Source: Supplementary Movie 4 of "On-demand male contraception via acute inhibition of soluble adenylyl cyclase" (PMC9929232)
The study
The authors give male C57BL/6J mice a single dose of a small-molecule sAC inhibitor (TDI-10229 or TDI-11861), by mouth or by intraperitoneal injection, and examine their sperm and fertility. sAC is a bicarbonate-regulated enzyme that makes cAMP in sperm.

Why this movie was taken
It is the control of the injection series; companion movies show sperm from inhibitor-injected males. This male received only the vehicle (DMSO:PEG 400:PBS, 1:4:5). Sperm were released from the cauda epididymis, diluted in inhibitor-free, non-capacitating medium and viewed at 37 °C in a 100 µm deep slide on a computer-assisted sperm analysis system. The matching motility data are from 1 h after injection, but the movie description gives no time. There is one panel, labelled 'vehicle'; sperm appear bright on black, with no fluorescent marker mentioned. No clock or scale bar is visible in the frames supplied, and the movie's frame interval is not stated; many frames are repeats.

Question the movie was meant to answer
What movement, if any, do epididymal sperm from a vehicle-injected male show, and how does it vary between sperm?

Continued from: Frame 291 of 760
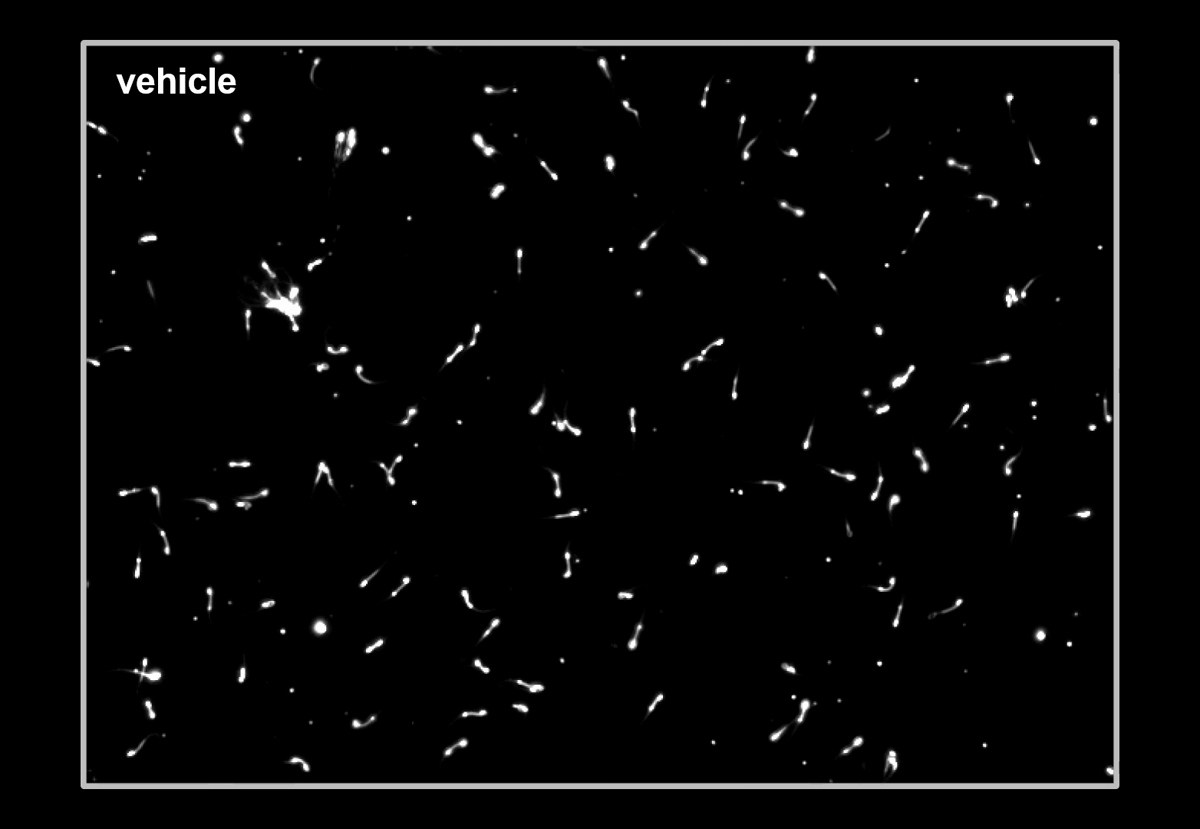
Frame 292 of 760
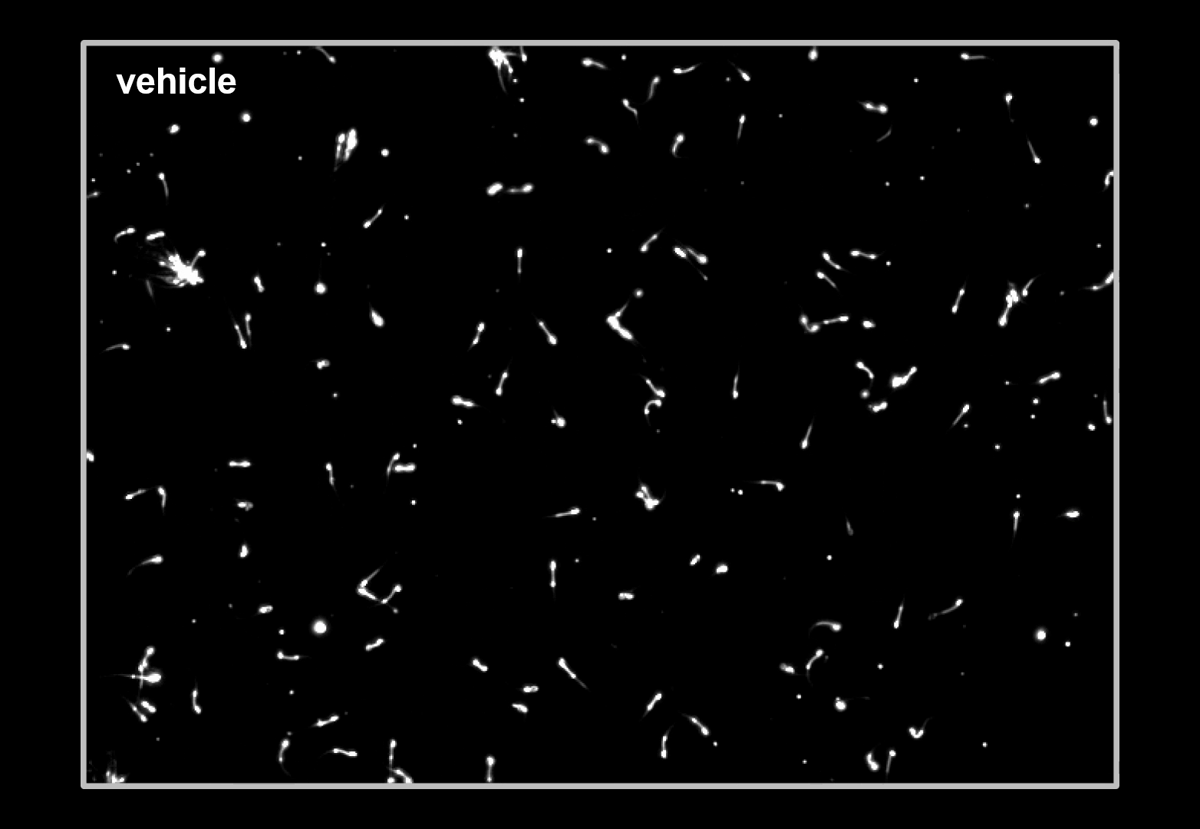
The sperm have probably begun another replay, not reversed their swimming: the cluster is back behind its forward path, and the departing cell again lies beside its stationary partner, while the small aligned group and many fixed sperm keep their places.

Set against the clip's end, this start shows partners changing around unmoved cells. One fixed sperm begins with a horizontal neighbour but ends in a Y with the departing pair member; another begins alone and ends in a V. Flagellar swimming thus brings cells together and takes them apart, which favours passing contact or crossing in depth over lasting adhesion.

A second group, its heads at the chamber view's upper margin and tails trailing inward, is present now but absent at the end. It probably swam out of view, though dispersal is possible, so grouped sperm too range from mobile to stationary. The separate sperm in the main cluster's path again resembles the body left at its rear in length and orientation, which fits overrunning but does not exclude a cluster member having fallen behind.

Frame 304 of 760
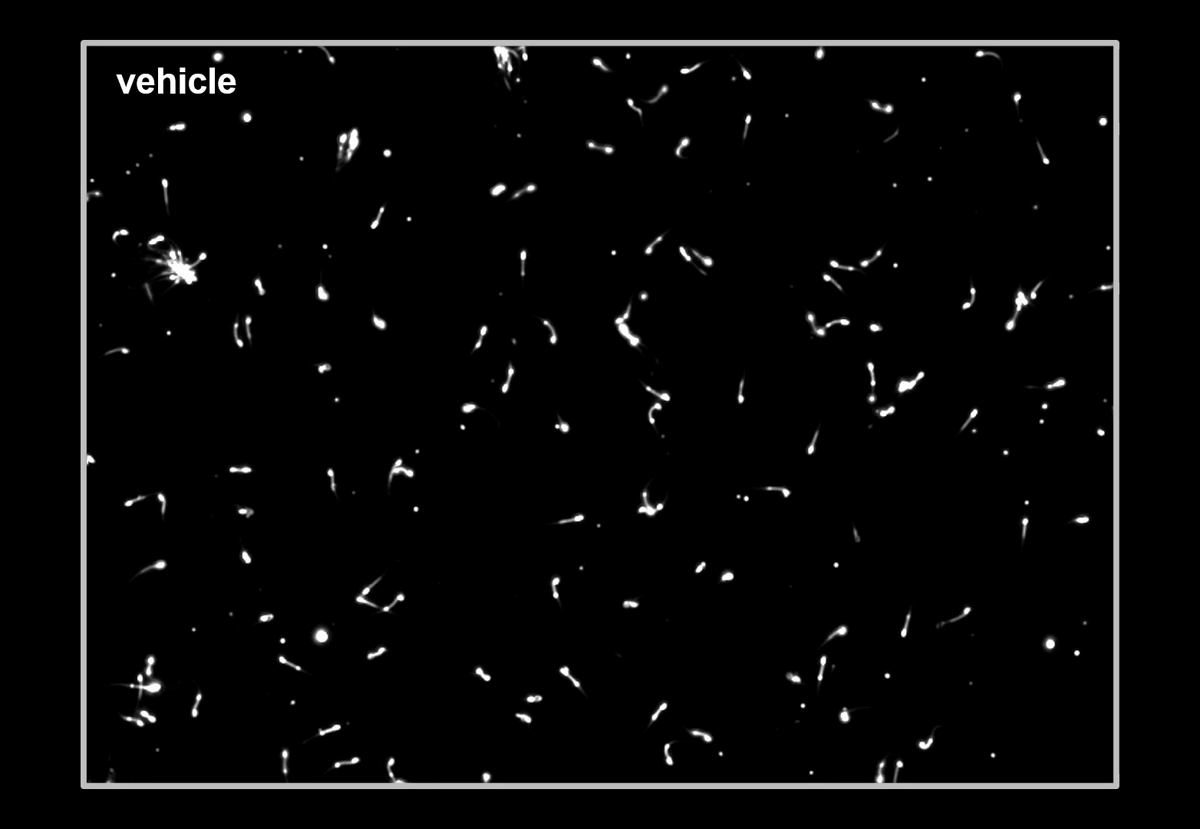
Flagellar swimming brings free sperm together and apart around unmoved neighbours before another probable restart. Mid-field, a curled swimmer leaves the flank of one fixed sperm, arches across the gap and folds into a hook beside a second; neither fixed cell shifts, so it was probably passing rather than adhering. Nearby, one sperm swings round to cross a fixed cell as an X, while others converge into a brief tangle. Several straight cells hold place and posture throughout.

The cluster advances as its fan draws into a narrow bundle, and the pair separates. The second group, at the upper edge, recedes gradually with its heads leading, which strengthens departure by swimming over dispersal.

Then the cluster, pair and upper group return together, with some tails in different bends and fixed cells slightly spread apart. This resembles the earlier short pass and its small rescaling, so it adds no evidence of sustained motility.

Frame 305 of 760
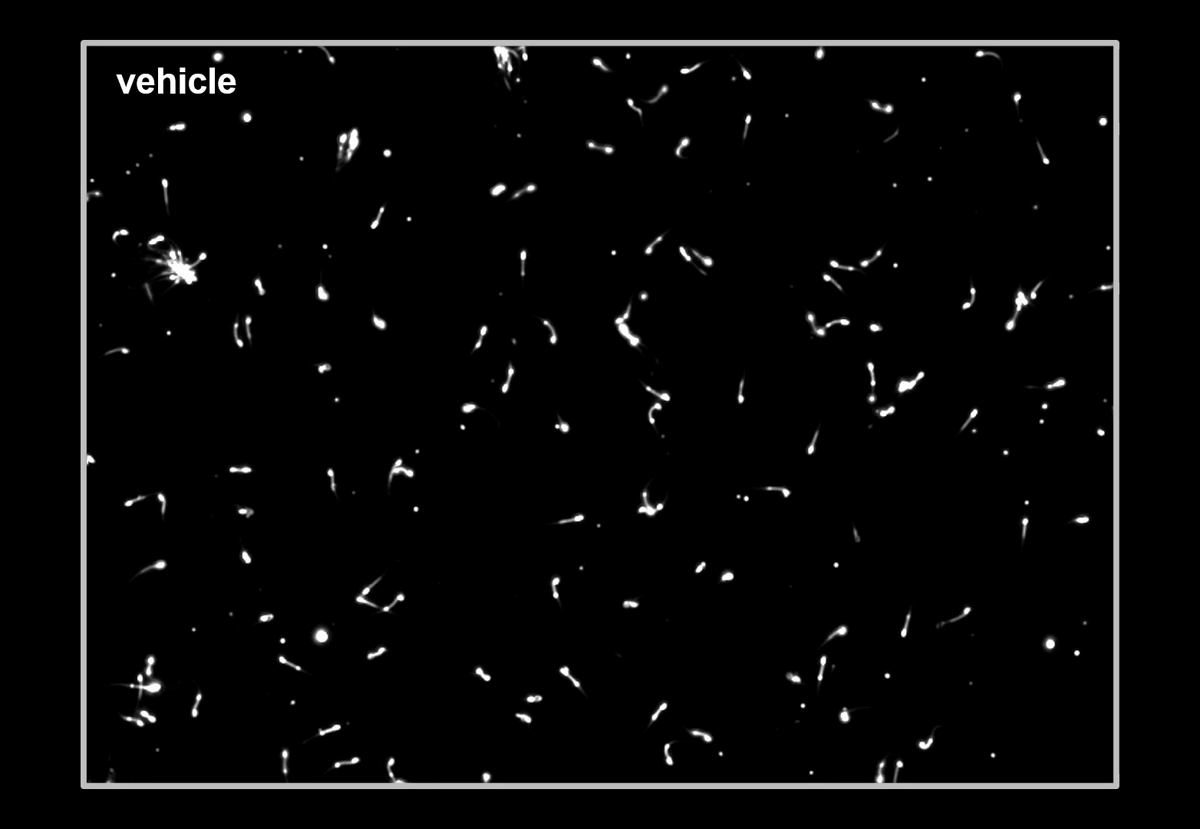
The sperm show no visible change over this step, so it almost certainly repeats one image and captures no pause in beating. The cluster keeps the same splay of tails and its projecting bodies, the side-by-side pair stays together, and free sperm caught in arcs and hooks hold exactly those bends. Independently beating flagella would not all halt at once, and even cells whose dynein had stopped would be expected to relax or drift a little in fluid.

The step therefore says nothing about which sperm are active: swimmers and fixed cells look alike when a single image is held. The evidence for mixed motility, with progressive, inefficiently bending and immobile sperm side by side, still rests on the passes in which some cells moved while their neighbours did not.

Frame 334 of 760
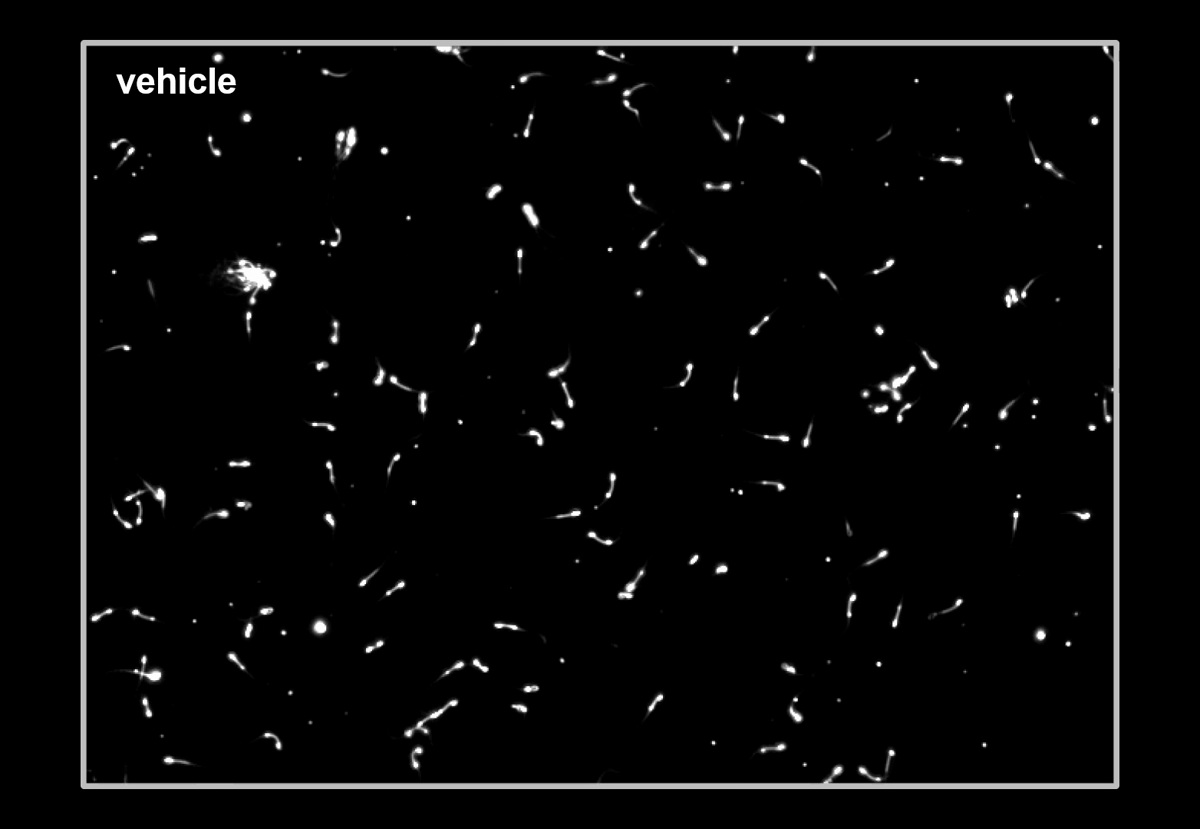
Flagellar swimming sorts these sperm again in what is probably another replay, now partway through. Three swimmers below and ahead of the cluster converge from different directions until their bodies nearly form a chain. One leaves the side of a fixed sperm that stays where it was. The others come in separately, one of them slow and round at first, probably tilted. Convergent paths, rather than shared adhesion, explain the grouping, since none was attached to another beforehand. The departing pair member covers nearly twice the cluster's distance, while the sperm ahead of the cluster swings its body through wide angles for a modest advance.

The cluster narrows to a pointed bundle, then broadens as its heads press on. The sperm in its path keeps its place until the leading bodies arrive. A body then lies just below the heads, tilted the other way; it is probably a cluster member, because a body was already swinging out there while the fixed sperm stood separately beside it. The fate of that sperm, caught or overrun, is still undecided. The upper group has almost left the view, while several straight sperm remain fixed.

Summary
Mouse sperm swim when dynein, powered by ATP, slides axonemal microtubules and bends the flagellum. From other work, cAMP made by sAC activates protein kinase A and speeds this beat (PMC2991337); the movie measures none of these molecules.

At frame 1, sperm lie mostly as single cells, with one large cluster and a few small groups. By frame 43, many single cells and the cluster have advanced head-first. Frames 43–47, 90–94 and 195–199 show tails switching between opposite bends. Some cells progress, others mainly turn, and nearly half stay fixed. The cluster's fan opens and closes, and it turns obliquely by frame 195.

Near frames 48, 94, 140, 152, 200, 246, 292 and 304, cells abruptly return to earlier positions because one clip of about 47 images restarts. A block of 152 frames, three full passes and a short one, runs five times to frame 760, so nothing new happens after the first pass. Real elapsed time is not stated; if the 45-image, 60 Hz protocol published by the same laboratory (PMC11855772) applied, a pass would last about three-quarters of a second. Endurance is untested.

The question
The movie answers this clearly in kind, partly in degree. Many epididymal sperm from this vehicle-injected male beat and swim head-first (frames 1–43, 48–90, 200–242). Others bend or pivot with little progress (43–47, 288–291). In this one field, roughly 55% of the sperm-shaped bodies change place and 45% stay put, often stiff and unbent; the split is rough because cells overlap and some bodies may be debris. Unmoved specks argue against bulk flow. The cluster also moves, while the small aligned group barely shifts.

It gives no absolute speed or reliable beat frequency, because interval and scale are unknown. One male without inhibitor supplies a motile baseline; it cannot by itself show that sAC drives this motility. The companion movies supply the contrast: almost no sperm change place 1 h after TDI-11861, many move when a cAMP analogue and a phosphodiesterase inhibitor (db-cAMP/IBMX) are added, and many also swim 1 h after TDI-10229.

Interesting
1. The cluster swims as a unit. It covers about half the distance of one fast single sperm, but close to the typical distance of the other swimmers (frames 200–242). Grouping may bring no speed benefit when members beat out of phase. I am fairly sure of the comparison, less of the cause. Test: track many clusters and singles, imaging member flagella at high speed.

2. Fixed sperm, nearly as many as the swimmers, sit among them through each pass (frames 1–43, 200–242). They could be dead, glass-bound or unactivated. I am confident of immobility, not cause. Test: add viability and mitochondrial dyes, use non-stick slides, then supply bicarbonate or a cell-permeable cAMP analogue.

3. Some active sperm fold and turn with little progress (frames 43–47, 288–291). This could reflect asymmetric bending, differences in calcium or cAMP, tethering, or motion in depth. I am confident of the variation, not the mechanism. Test: combine fast 3D flagellar tracking with cAMP or calcium sensors in individual sperm.

